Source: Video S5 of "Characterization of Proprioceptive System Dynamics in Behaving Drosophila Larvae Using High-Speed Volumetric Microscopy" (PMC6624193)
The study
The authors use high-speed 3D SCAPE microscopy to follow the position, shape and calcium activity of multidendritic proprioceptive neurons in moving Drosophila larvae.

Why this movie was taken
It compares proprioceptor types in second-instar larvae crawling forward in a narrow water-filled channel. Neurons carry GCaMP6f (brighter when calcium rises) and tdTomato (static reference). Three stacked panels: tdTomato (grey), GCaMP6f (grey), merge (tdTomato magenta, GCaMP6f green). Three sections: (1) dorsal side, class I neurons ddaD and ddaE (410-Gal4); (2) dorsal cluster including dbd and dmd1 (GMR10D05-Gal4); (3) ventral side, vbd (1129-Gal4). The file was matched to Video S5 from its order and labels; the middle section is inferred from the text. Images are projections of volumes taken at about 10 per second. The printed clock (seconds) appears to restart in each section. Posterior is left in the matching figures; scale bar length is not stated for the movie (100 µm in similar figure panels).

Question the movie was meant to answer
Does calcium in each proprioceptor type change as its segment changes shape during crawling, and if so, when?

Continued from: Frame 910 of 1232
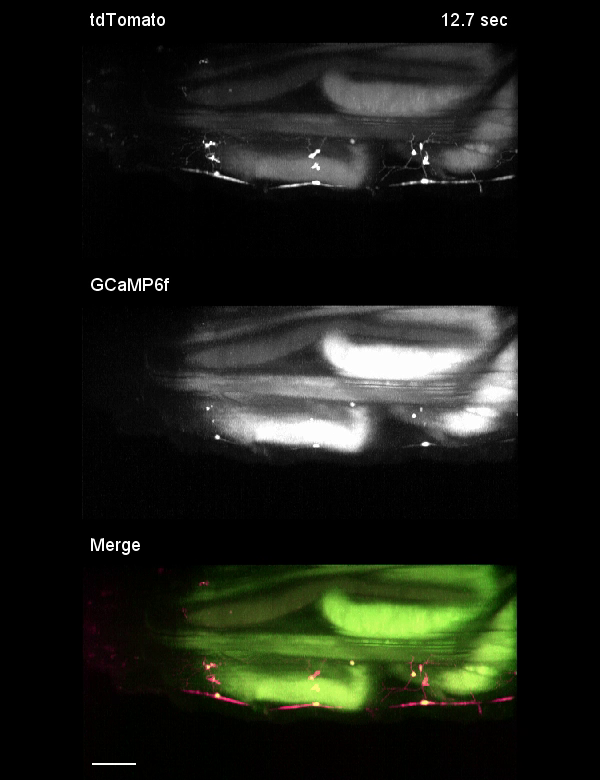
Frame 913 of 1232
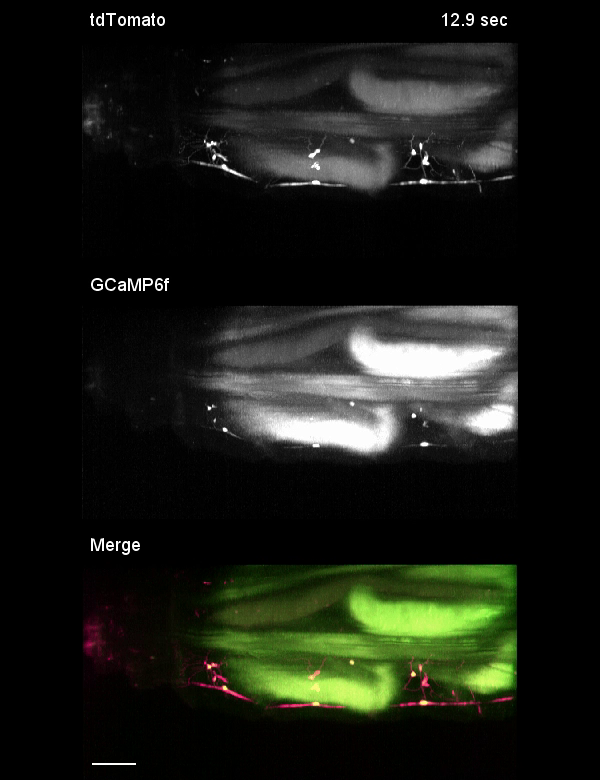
The fourth body-wall wave is just reaching the hindmost clear segment, while the viscera still lead. Both gut tubes advance together by about a quarter of a segment in 0.2 s. The hindmost dbd soma moves forward far less, shortening the gap to the next dbd by just under a tenth. Its class I neighbours shift less again and its dendrite tilts, so the wall there is probably tipping or shearing before it shortens strongly. The two clusters ahead stay fixed. Diffuse tdTomato signal at the tail side may be posterior tissue being drawn into view.

Calcium has not clearly followed yet: the hindmost dbd keeps a thin GCaMP6f-positive forward dendrite. The headmost clear dbd's dendritic signal remains weak at unchanged length. Gut glow around it is receding but still about twice its earlier level, so glare still limits the reading and calcium loss cannot be separated from it. Beside it, a class I soma becomes clearer as that glow retreats, probably through unmasking rather than activation.

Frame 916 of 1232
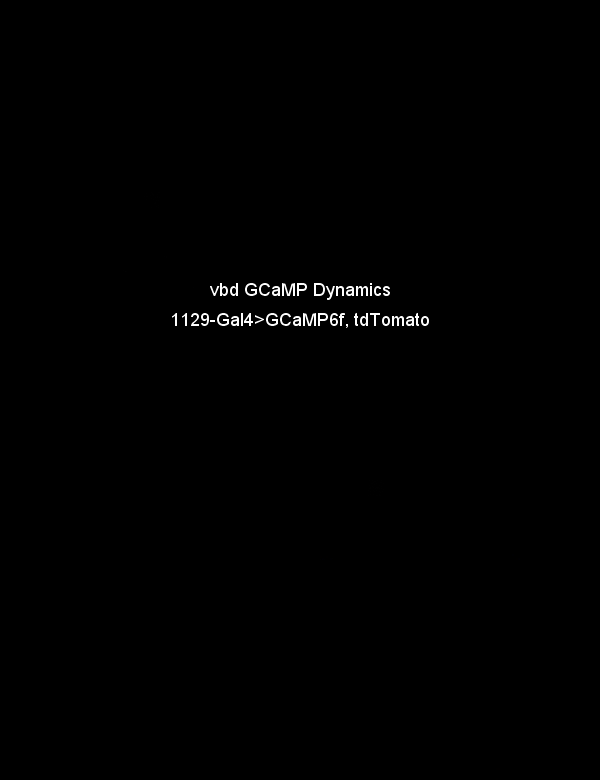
The dbd section ends here, with the fourth wave only just entering the hindmost clear segment. No tissue is visible, so whether those neurons switched activity as before cannot be told. Across the three earlier waves, dbd dendrites were GCaMP6f-poor in shortened segments and generally regained signal on re-extension, while class I processes did the reverse. The probable dmd1, the third soma with a hooked dendrite, showed no clear calcium phase. The thinning of dbd dendrites around visceral surges was largely shared with tdTomato or overlaid by gut glow, so it does not establish adaptation.

The title moves to vbd, a bipolar-dendrite neuron of the ventral body wall, labelled by 1129-Gal4. If bipolar shape alone set the response, vbd should follow dbd and brighten with stretch. If its attachments or dendrite geometry make it fold or bend as the ventral wall contracts, calcium should instead rise with shortening, as in class I. The useful test is whether its GCaMP6f changes, relative to tdTomato, at segment compression or at re-extension.

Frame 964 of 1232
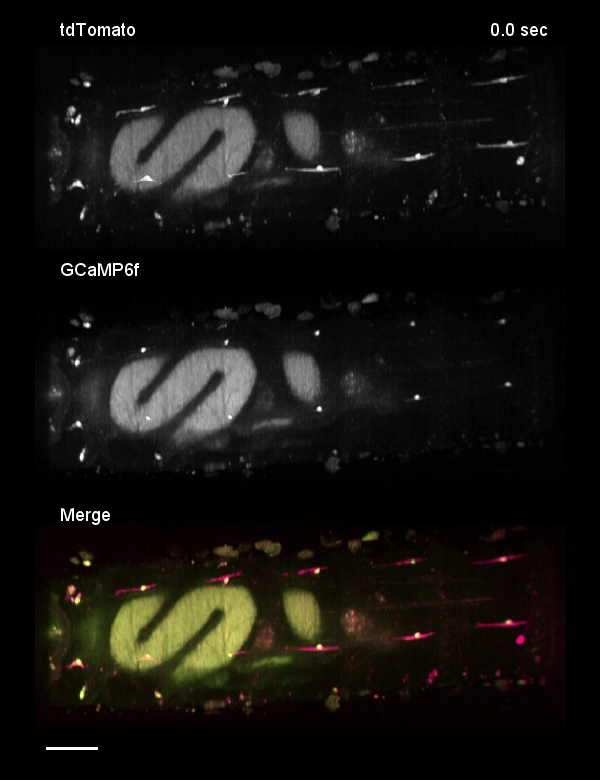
A third larva, seen from its ventral side, shows vbd as two rows, one neuron per hemisegment on each side, and its resting state already differs from that of dbd. In the mid-body and headward segments, tdTomato marks straight dendrites along the body axis, yet GCaMP6f is largely confined to the somata. dbd in comparably extended segments had GCaMP6f-rich dendrites, so vbd does not appear tonically active at this length, although driver strength and display scaling may differ.

Toward the tail, intervals between somata are shorter and two vbds on one side have dendrites bent into a shallow peak. The hindmost of these carries GCaMP6f along its bent arms, hinting that folding, not stretch, admits calcium. The tail segments may be contracting, but naturally smaller segments, depth or expression could also explain this single frame.

Gut autofluorescence fills both channels around the second bent vbd, so its dendritic calcium cannot be judged.

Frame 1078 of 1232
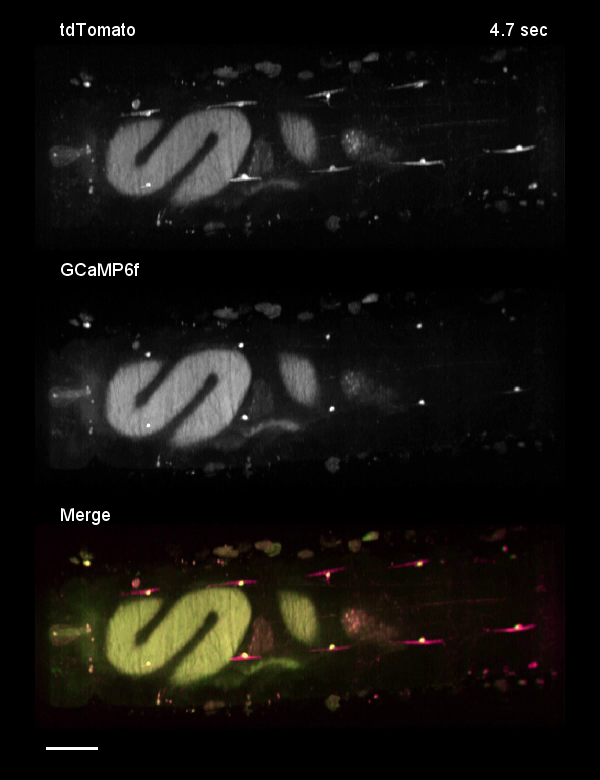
Vbd signals when its segment shortens, the opposite of dbd, although both neurons have bipolar dendrites. One contraction wave passes from tail to head, and by 4.0 s the visible body wall has relaxed about one segment farther forward. At 2.4 and 3.1 s, vbds in the compressed headward segments bend into peaks and GCaMP6f fills their arms. A vbd just headward of mid-body goes from straight with GCaMP6f mainly in its soma, to folded and calcium-rich near 3 s, then back again by 4.0 s. In this cell the GCaMP6f/tdTomato ratio of the arms rises more than tenfold and returns, which expression, segment size or crowding cannot explain. Folding probably opens mechanosensitive channels. In other work too, vbd is grouped with contraction-sensing proprioceptors and dbd is the only known stretch receptor of the set (PMC10410283).

At 1.6 s the gut is pinched where vbds are folded, and it lies behind the wave by 2.4 s, as if displaced tailward through the contracting segments. Between 4.0 and 4.7 s it moves forward by just over half a segment past stationary vbds, probably starting the next stride; these straight neurons stay quiet.

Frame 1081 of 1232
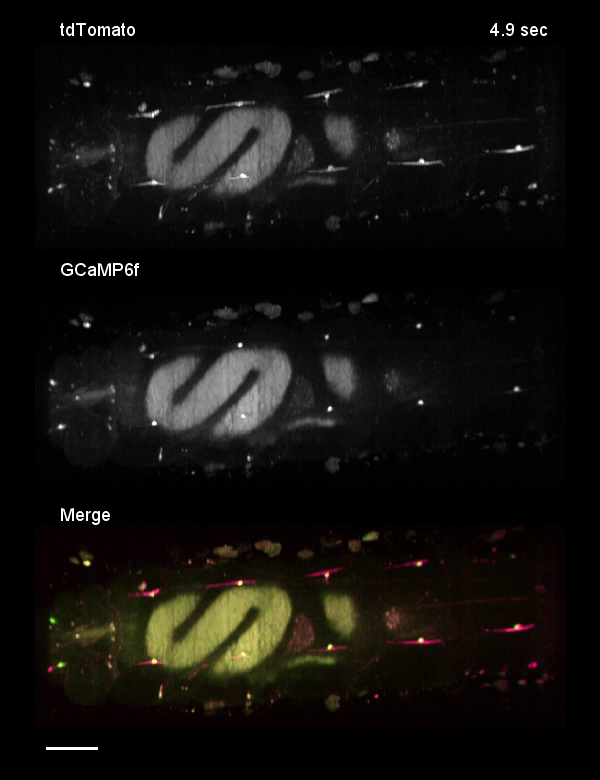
The third larva's next stride is now visible at its source: the tail wall advances while the gut still runs ahead of it. In 0.2 s, a row of spots crossing the tail, probably part of the cuticle, moves forward by about a quarter of a segment and closes roughly a third of its gap to the hindmost clear vbds. Those vbds shift only slightly, and the ones farther forward stay put. This gives direct support to the earlier inference that tail contraction starts the visceral surge. The gut advances almost half a segment with its folds preserved, farther than that wall, so it is probably being pushed by pressure or pulled by attachments elsewhere.

Two small GCaMP6f-rich cells enter at the tail, perhaps vbds activated by shortening, but their identity and earlier state are unknown. One hindmost vbd looks shorter and slightly kinked in tdTomato, yet GCaMP6f remains mostly in its soma, so folding may be starting before a detectable calcium rise. Its partner, uncovered by the gut, is straight and also quiet.

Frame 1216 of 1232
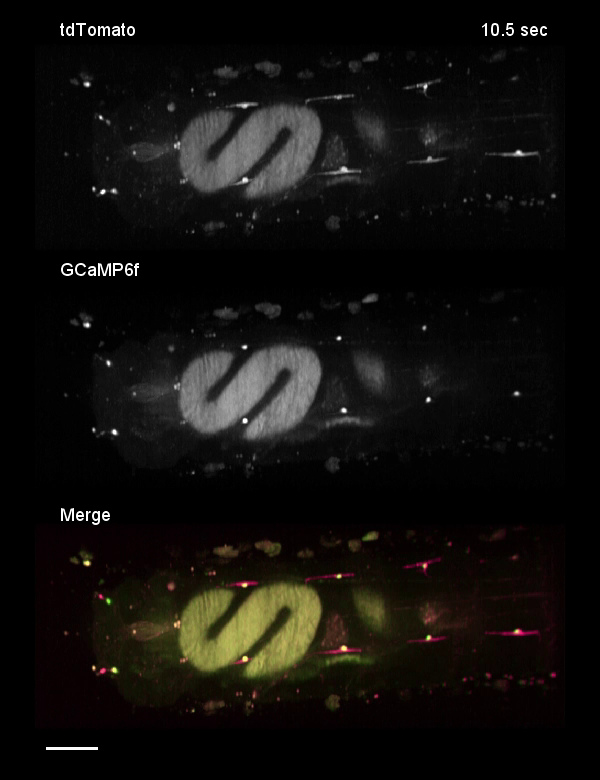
Vbd repeats its shortening response as a second wave crosses the whole visible body wall, making coincidence unlikely. The hindmost pair, one already kinked at 4.9 s, is folded with GCaMP6f-rich arms by 5.7 s, which fits bending that starts before detectable calcium. The folded, GCaMP6f-rich state reaches mid-body by 7.7 s and headward segments by 8.6 s, while vbds behind straighten and fall back to signal mainly in their somata. In a tracked headward vbd the GCaMP6f/tdTomato ratio of the arms again climbs several-fold as it folds, so crowding alone does not account for the gain. By 9.5 s the neurons are quiet, each about where its forward neighbour had been.

The gut rides ahead until about 6.7 s, with a thin strand trailing through the contracted region. By 7.7 s most of it lies behind the folded vbds, its front tapered, so contracting segments probably squeeze it tailward. It refills its loop, then moves forward again with the tail by 10.5 s, probably starting another stride.

The small tail cells stay GCaMP6f-rich throughout, weakening my suggestion that shortening had activated them.

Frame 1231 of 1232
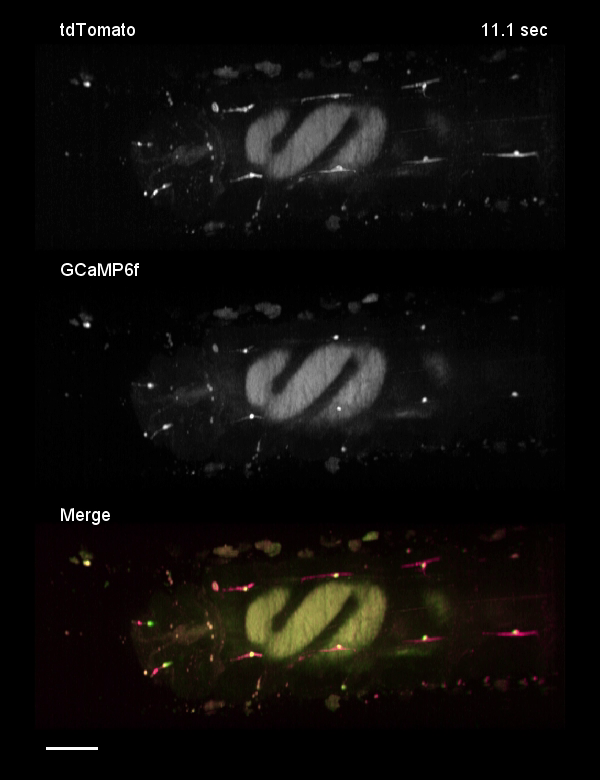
A third stride starts from the tail just as the movie ends, and the hindmost vbds are only beginning to deform. The row of cuticular spots moves forward and closes about two-fifths of its gap to those vbds, while the gut travels roughly three-quarters of a segment, again outrunning the tail wall. The vbds ahead barely move and stay straight, with GCaMP6f mainly in their somata.

The hindmost pair shows slight bends in tdTomato. One, uncovered as the gut leaves, also shows a thin GCaMP6f-positive arm, perhaps early calcium entry, though gut glow hid this arm before. The small tail cells now reveal short, GCaMP6f-filled processes, supporting a neuronal identity without proving they are vbds.

Overall, the three sections show class I and vbd signals rising with shortening, and dbd dendritic signal with extension. Different types could therefore report opposite phases of the same wave; dendrite geometry and attachment probably set which phase each prefers.

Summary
Drosophila larvae sense crawling through repeated segmental neurons that the body wall deforms as a contraction wave passes from tail to head. Mechanosensitive channels probably convert each deformation into calcium entry. In the class I larva, waves crossed at about 0.7–3.5 s, 4.8–7.5 s and 9.4–13 s, and a fourth stride was starting at the end. ddaD and ddaE dendrites folded and, with their axons, became GCaMP6f-rich in shortened segments, then dimmed largely within about a second of re-extension. Between waves they stayed mostly quiet.

In the second larva, three waves finished by about 2, 7 and 11 s and a fourth began at 12.7 s. dbd dendrites were GCaMP6f-poor in shortened segments and generally regained signal afterwards, while class I cells did the reverse. In the third larva, vbd folded and brightened during waves at about 0–4 s and 5–9 s; a third stride began by 10.5 s. In all three larvae the viscera surged forward before the visible body-wall wave.

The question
Largely yes. Calcium follows segment shape in class I, dbd and vbd, and the phase is clear. Class I signals rise during shortening (frames 304, 439 and 556). dbd dendritic signal is low during shortening and returns on re-extension (frames 691, 739 and 910). vbd rises during shortening (frames 1078 and 1216), with the GCaMP6f/tdTomato ratio of one tracked cell's arms climbing more than tenfold and falling back. Reversal within the same cells argues against fixed expression differences, and tdTomato shows dbd dendrites still present when their GCaMP6f is low. Other work likewise names dbd the only known stretch receptor and groups the other types as contraction-sensing (PMC10410283).

The movie does not settle dmd1, probably the third soma with a hooked dendrite, whose GCaMP6f showed no clear rise over tdTomato. Tailward class I dendrites, expected to be ddaE's, sometimes peaked 0.1–0.4 s before headward ones at mid-body, but neighbouring arbors overlap, so the order is not secure. Each section shows one larva.

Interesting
First, the gut advances before the visible wall (all larvae), then recoils tailward (frames 613–910 and 1078–1231). Tail contraction may drive it through pressure or attachments. The lead is secure; the cause is probable. Visceral sliding alone did not visibly excite resting class I cells. Tracking the tail and gut together, then cutting attachments or silencing tail muscles, would test the cause.

Second, dbd dendritic GCaMP6f thins without visible shortening at about 3.5, 8.0 and 12.5 s. Because tdTomato often falls too or gut glow covers the dendrite, tilt, depth and glare explain much of this, and adaptation is not established. Holding segments at fixed lengths, with and without gut displacement, while recording the ratio would separate these.

Third, vbd and dbd both have bipolar dendrites yet prefer opposite phases, so attachment and bending probably matter more than bipolar shape. The contrast is secure, the mechanism a guess. Imposed bending versus stretch, channel mutants and severed attachments would test it.

